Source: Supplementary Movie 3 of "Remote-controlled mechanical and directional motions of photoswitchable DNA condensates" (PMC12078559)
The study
The authors build micrometre-scale condensates from synthetic three-armed DNA motifs that join through sticky ends. Azobenzene, a compound that changes shape under UV or visible light, is put into some sticky ends, and the authors test what light does to the condensates. There are no cells.

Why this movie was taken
It belongs to the tests of condensates made of two DNA types, one with azobenzene (light-responsive) and one without, coupled by a six-armed cross-linker DNA. The sample is in buffer between glass plates and is under UV (360-370 nm), which both drives azobenzene and excites Alexa405 on the non-responsive DNA. The grey signal is therefore most likely the non-responsive DNA, used as a tracer; the responsive DNA would not be seen directly. The movie probably matches a figure with two azobenzenes per sticky end at 30°C, but its legend does not confirm this. Single panel, widefield fluorescence; clock in seconds, 0.0 to 46.4 s. Scale bar 50 µm.

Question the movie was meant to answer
What, if anything, happens to the arrangement and position of the non-responsive DNA during UV irradiation?

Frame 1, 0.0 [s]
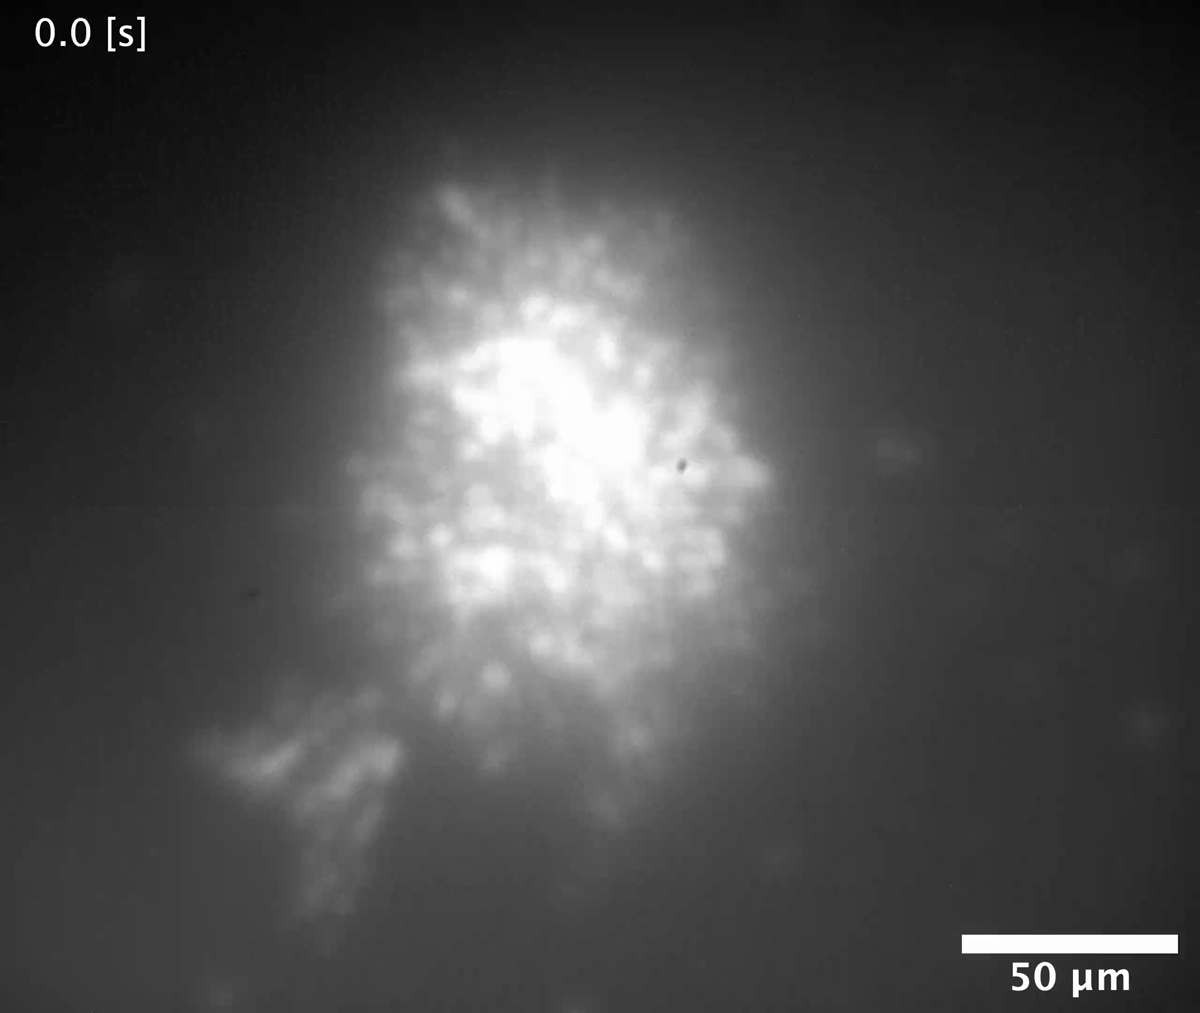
The system is a DNA condensate: three-armed motifs bind through short, reversible sticky-end duplexes, forming a network that can behave as a liquid or a gel depending on how long those bonds last. Here two networks are coupled by a six-armed cross-linker that carries both kinds of sticky end. UV switches azobenzene from its flat trans form to the bent cis form, which is known to weaken base pairing, so the responsive network should loosen while the other keeps its bonds. The experiment asks whether that loosening moves or rearranges the non-responsive DNA, which most likely gives the signal.

At the start, the non-responsive DNA is held in one irregular assembly roughly 90 by 130 µm, built of many clumps several micrometres across rather than a smooth, rounded droplet. Such a rough outline suggests that the coupled network is gel-like, or relaxes too slowly for surface tension to round it. The dimmer gaps between clumps are probably filled by unseen responsive DNA, though this is a guess. The brightest core is probably thickest, but saturation and out-of-focus light hide its structure. A smaller, streaky piece lies beside the main body, and whether they are connected is unclear. Because imaging itself uses UV, switching may already be starting.

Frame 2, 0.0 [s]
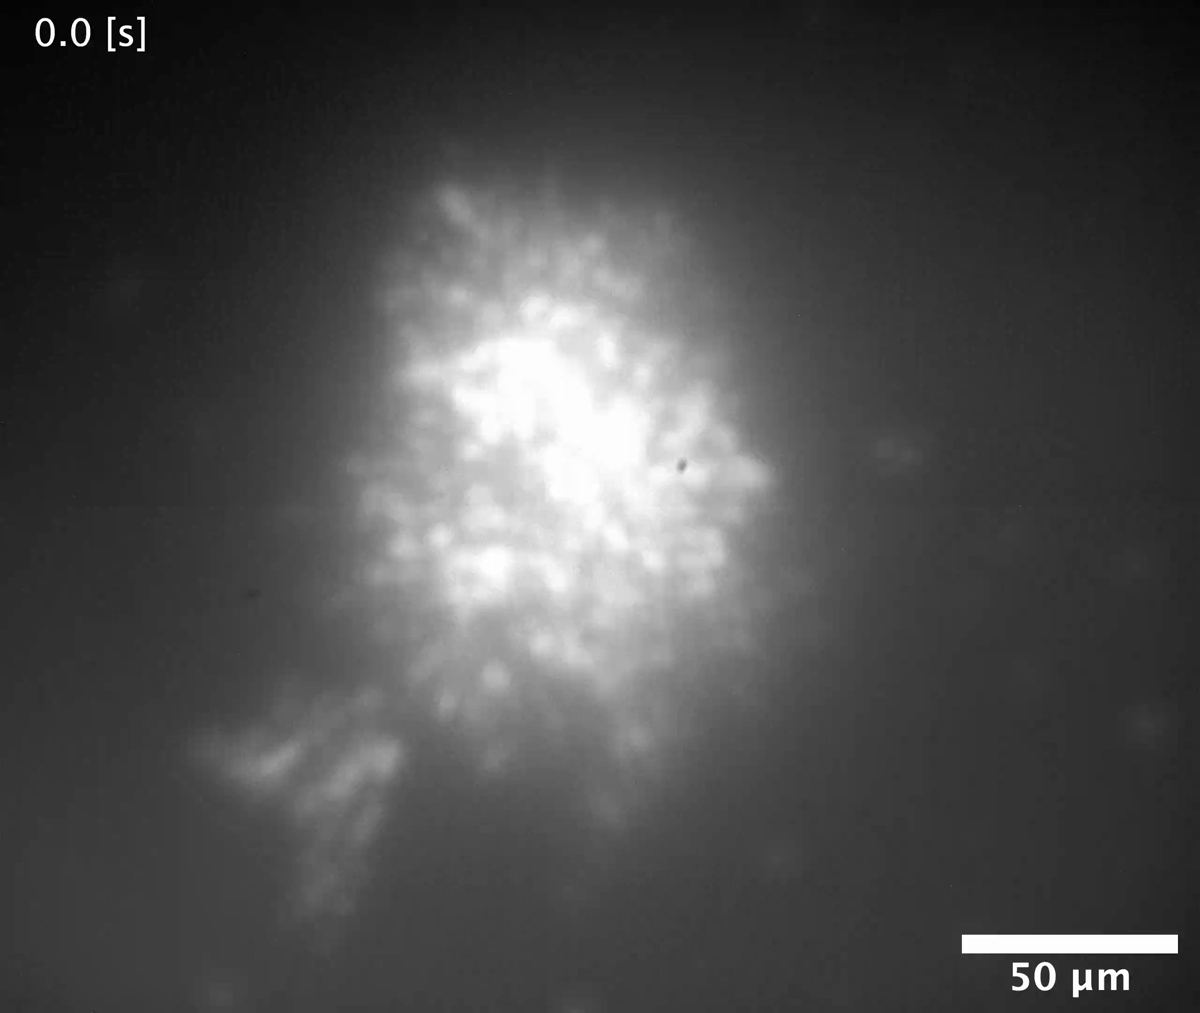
The DNA assembly has not changed: its clumps, rough edge and the streaky piece beside it all keep their shapes and positions. The clock still reads 0.0 s, so this is probably the same starting moment held on screen. The match therefore cannot tell us whether the coupled network resists UV or how fast azobenzene switching loosens the responsive sticky ends. It does serve as a baseline, since the slight differences in the dim surroundings are no more than image noise and do not show DNA leaving the condensate. Later shifts of the non-responsive clumps, relative to each other or to the assembly as a whole, can be judged against this arrangement.

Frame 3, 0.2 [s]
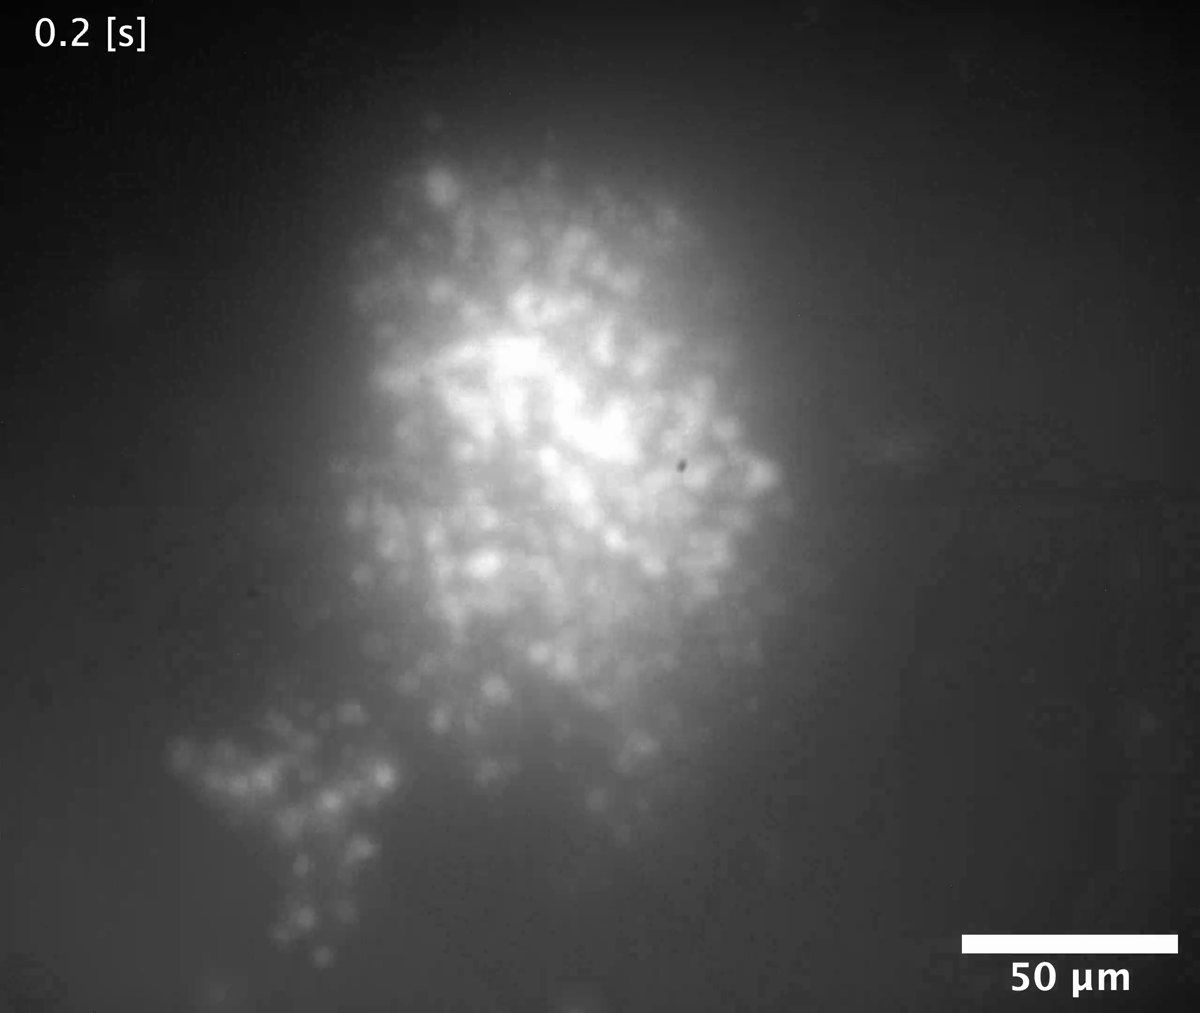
The coupled network is already giving way: the non-responsive clumps spread apart while remaining intact. Over 0.2 s, clumps on the upper, lower and one lateral flank move outward by roughly 2-6 µm, the opposite flank moves little, and gaps open between clumps. Opposite edges separate, so drift alone cannot explain this. Clumps this size should diffuse well under 1 µm in that time, so a directed push or flow is more likely. Probably UV has broken up responsive sticky ends, and the unseen network swells or liquefies outward, carrying the clumps, whose own bonds hold. Local heating or outside flow remain possible.

The side piece now resolves into separate spots, and its far tips lie farther from the main body. Its earlier streaks were therefore probably clumps blurred by motion during exposure, so movement had likely begun by the first frame, which is not a true resting baseline. The core dims, consistent with thinning, though bleaching or refocusing could contribute.

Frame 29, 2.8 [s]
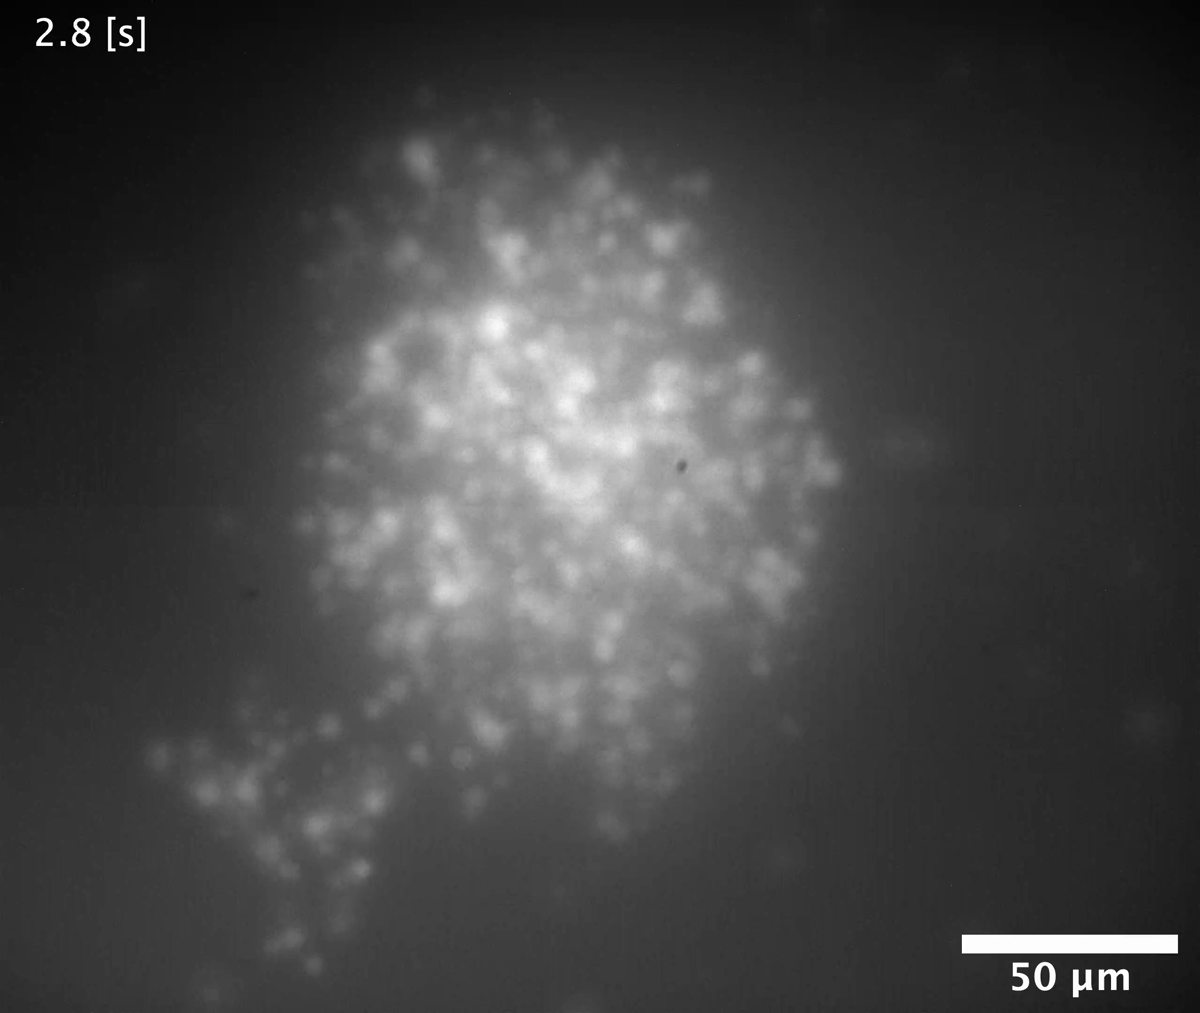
The coupled condensate keeps expanding, and it does so as a carrier that spreads with its clumps embedded rather than as clumps scattering at random. Over 2.6 s the body widens from about 100 to 125 µm. Edge clumps travel roughly 7-14 µm outward while those near the core move less, and recognisable clumps largely keep their neighbours as gaps open between them. The flank that barely moved earlier now advances too. The leading edge moves at a fairly steady 5 µm/s or so, slower than the first jump.

Probably the UV-loosened responsive network is swelling or flowing outward, while the bonds within the non-responsive clumps hold: they separate without visibly dissolving. The further dimming of the core fits a thick pile thinning as it spreads, though bleaching may add to it. A faint speck about 15 µm off one flank moves out roughly 10 µm, about as far as the edge behind it, while specks farther from the body stay nearly still. Unseen responsive DNA may therefore already reach past the visible clumps there, or displaced buffer may push the speck; a general current is unlikely, unless the far specks are stuck to the glass. The side piece loosens less, and the growing main body closes in on it.

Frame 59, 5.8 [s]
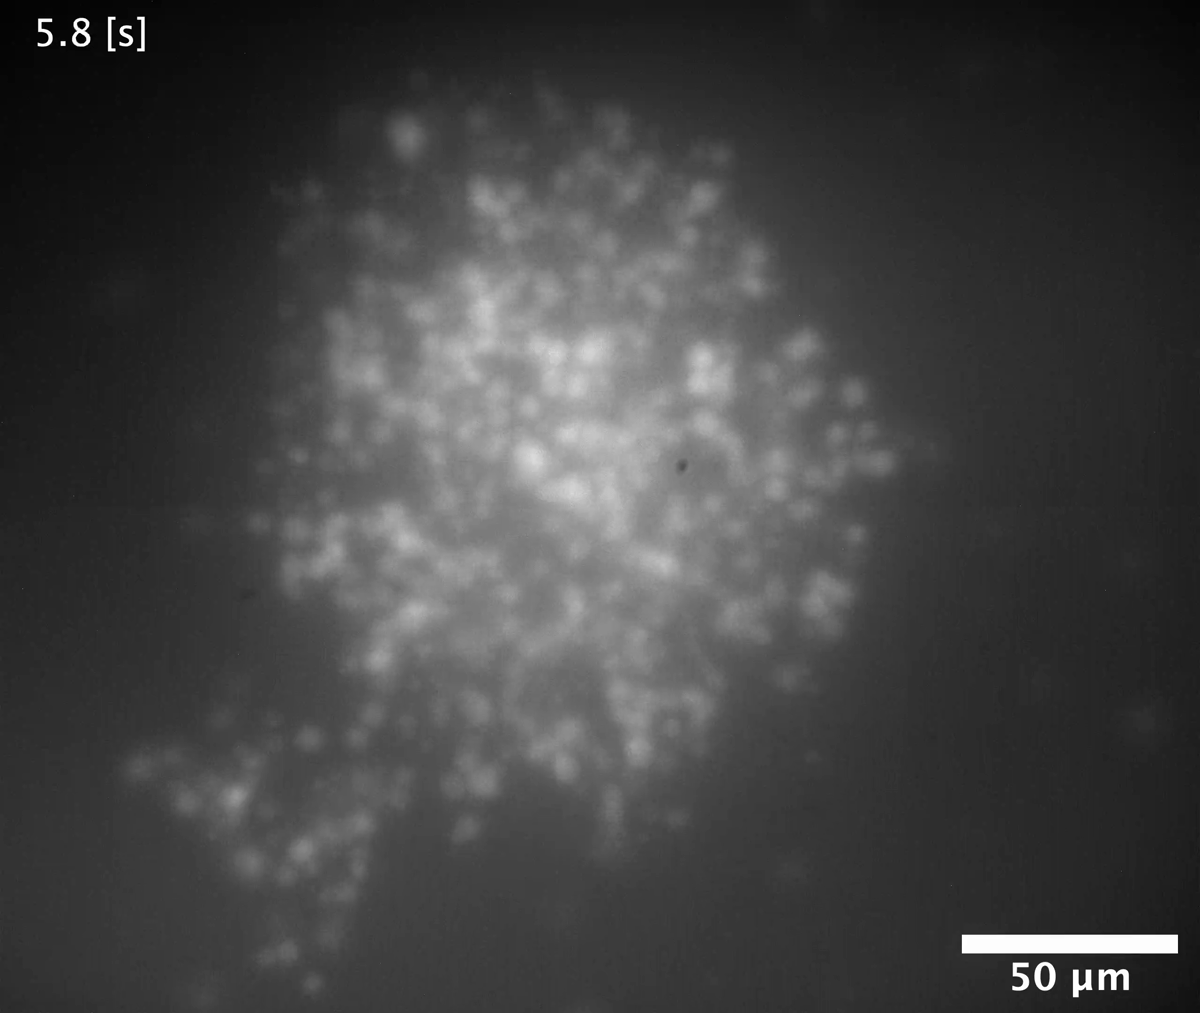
The non-responsive clumps are still being carried outward, but more slowly: each lateral edge advances about 10 µm in 3 s (roughly 3.5 µm/s, down from 5), widening the body to about 145 µm. Compact groups, such as a four-clump cluster partway out, travel intact, so bonds within clumps evidently survive while the coupling material between them yields.

The stretching is uneven. That cluster moves about 10 µm, nearly as far as the edge beyond it, while a core clump hardly shifts; near the top, an outer clump lags those behind it. This fits a softened mound flowing outward and thinning better than uniform swelling, though clumps at different depths could mislead.

The faint speck off one flank keeps moving out ahead of the clumps, by about 6-7 µm, and one off the opposite flank, nearly still until now, moves about 5 µm as the edge approaches it; distant specks barely move. An outward push therefore reaches a short way beyond the visible edge on both flanks, either because the unseen responsive DNA extends there or because displaced buffer pushes the specks. The side piece shifts away about 5 µm, possibly pushed likewise.

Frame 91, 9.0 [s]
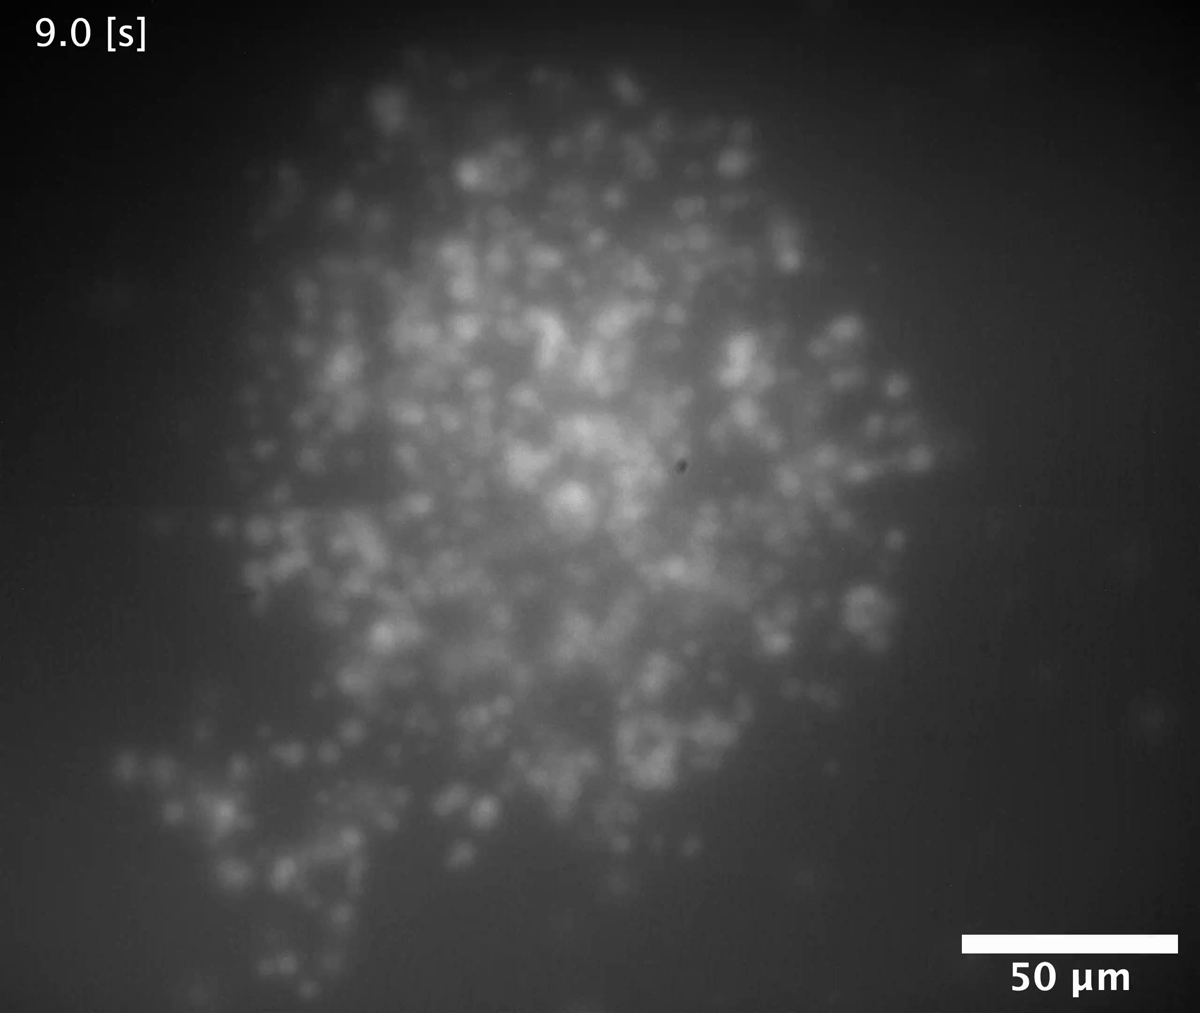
The coupled network is still spreading but slowing: each lateral edge advances about 9 µm in 3.2 s (just under 3 µm/s), widening the body to roughly 160 µm. A viscous mound spreading and thinning would slow like this, as would swelling nearing its limit, so slowing alone cannot separate them.

The groups of non-responsive clumps are less rigid than I suggested. The four-clump cluster travels about 7 µm but becomes narrower and elongated, a central group opens into a V, and clumps near the lower edge now ring a dim gap. Individual clumps persist, so their own bonds probably hold while the unseen responsive DNA yields between them, although turning or focus change could alter these outlines.

In the side piece, clumps nearest the main body are displaced about 5-6 µm and the far tips only 1-3 µm. That gradient supports an outward push that fades with distance, through buffer or loosened DNA, over the piece's own expansion.

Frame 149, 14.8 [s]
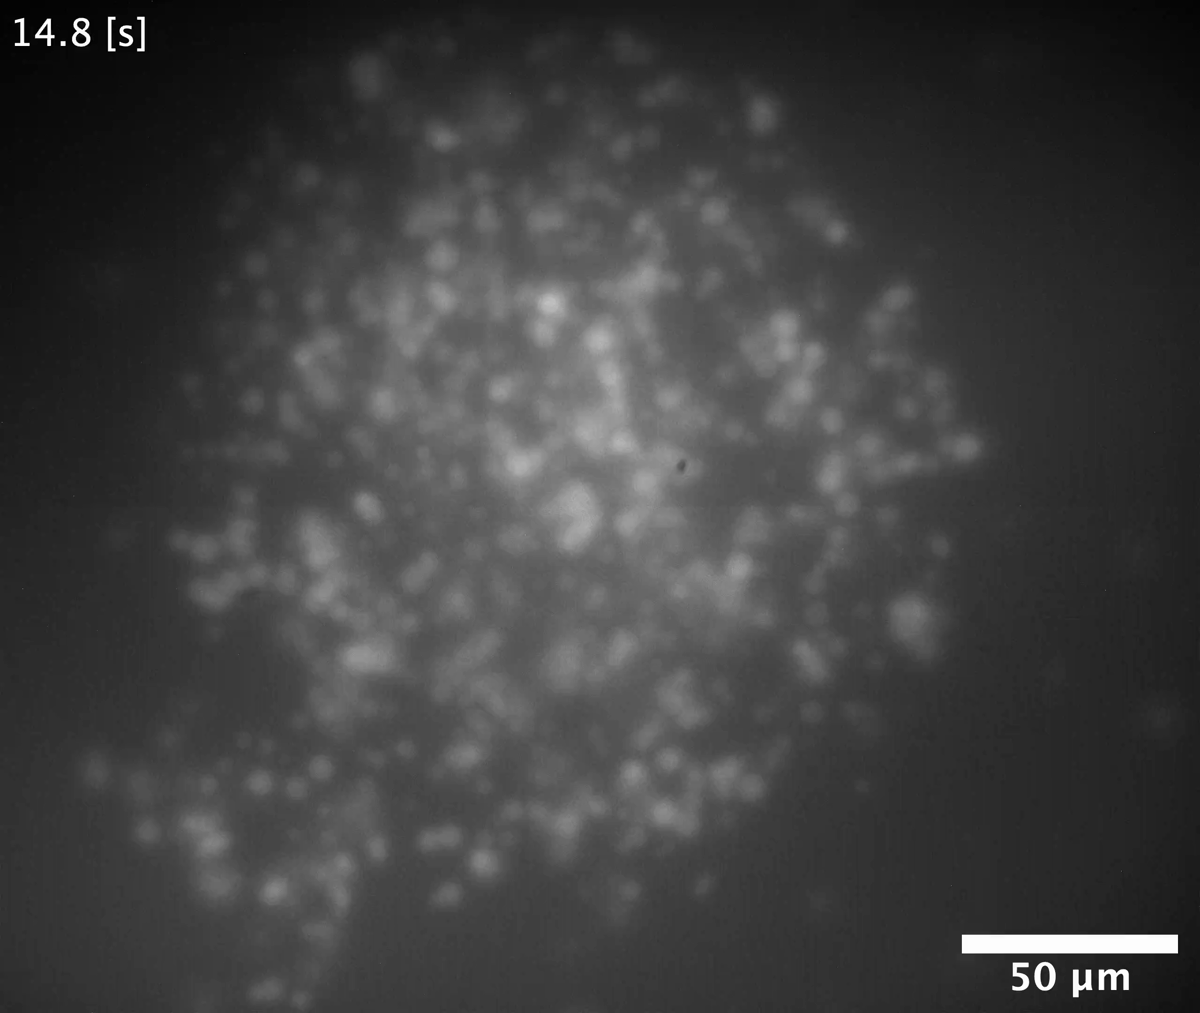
The coupled network keeps spreading and slowing: each lateral edge creeps out about 10 µm in 5.8 s (just under 2 µm/s), widening the body to roughly 180 µm, with no abrupt jump or recoil along the way. The upper and lower edges advance about as far, so the push is still outward on all sides.

Inside, the groups are coming apart into smaller units. The ring near the lower edge opens into separate clumps, and the four-clump cluster spreads as it travels about 10 µm. Near the slow-moving core, non-responsive clumps become drawn out into a chain, and one flank group lengthens into a branched string. Such strings suggest that some clumps remain linked to neighbours, through surviving cross-linkers or their own sticky ends, while the softened responsive DNA around them yields; chance overlap at different depths could mimic this.

The side piece is still displaced away, about 10 µm nearest the main body and less at most of its far tips, so the fading push persists.

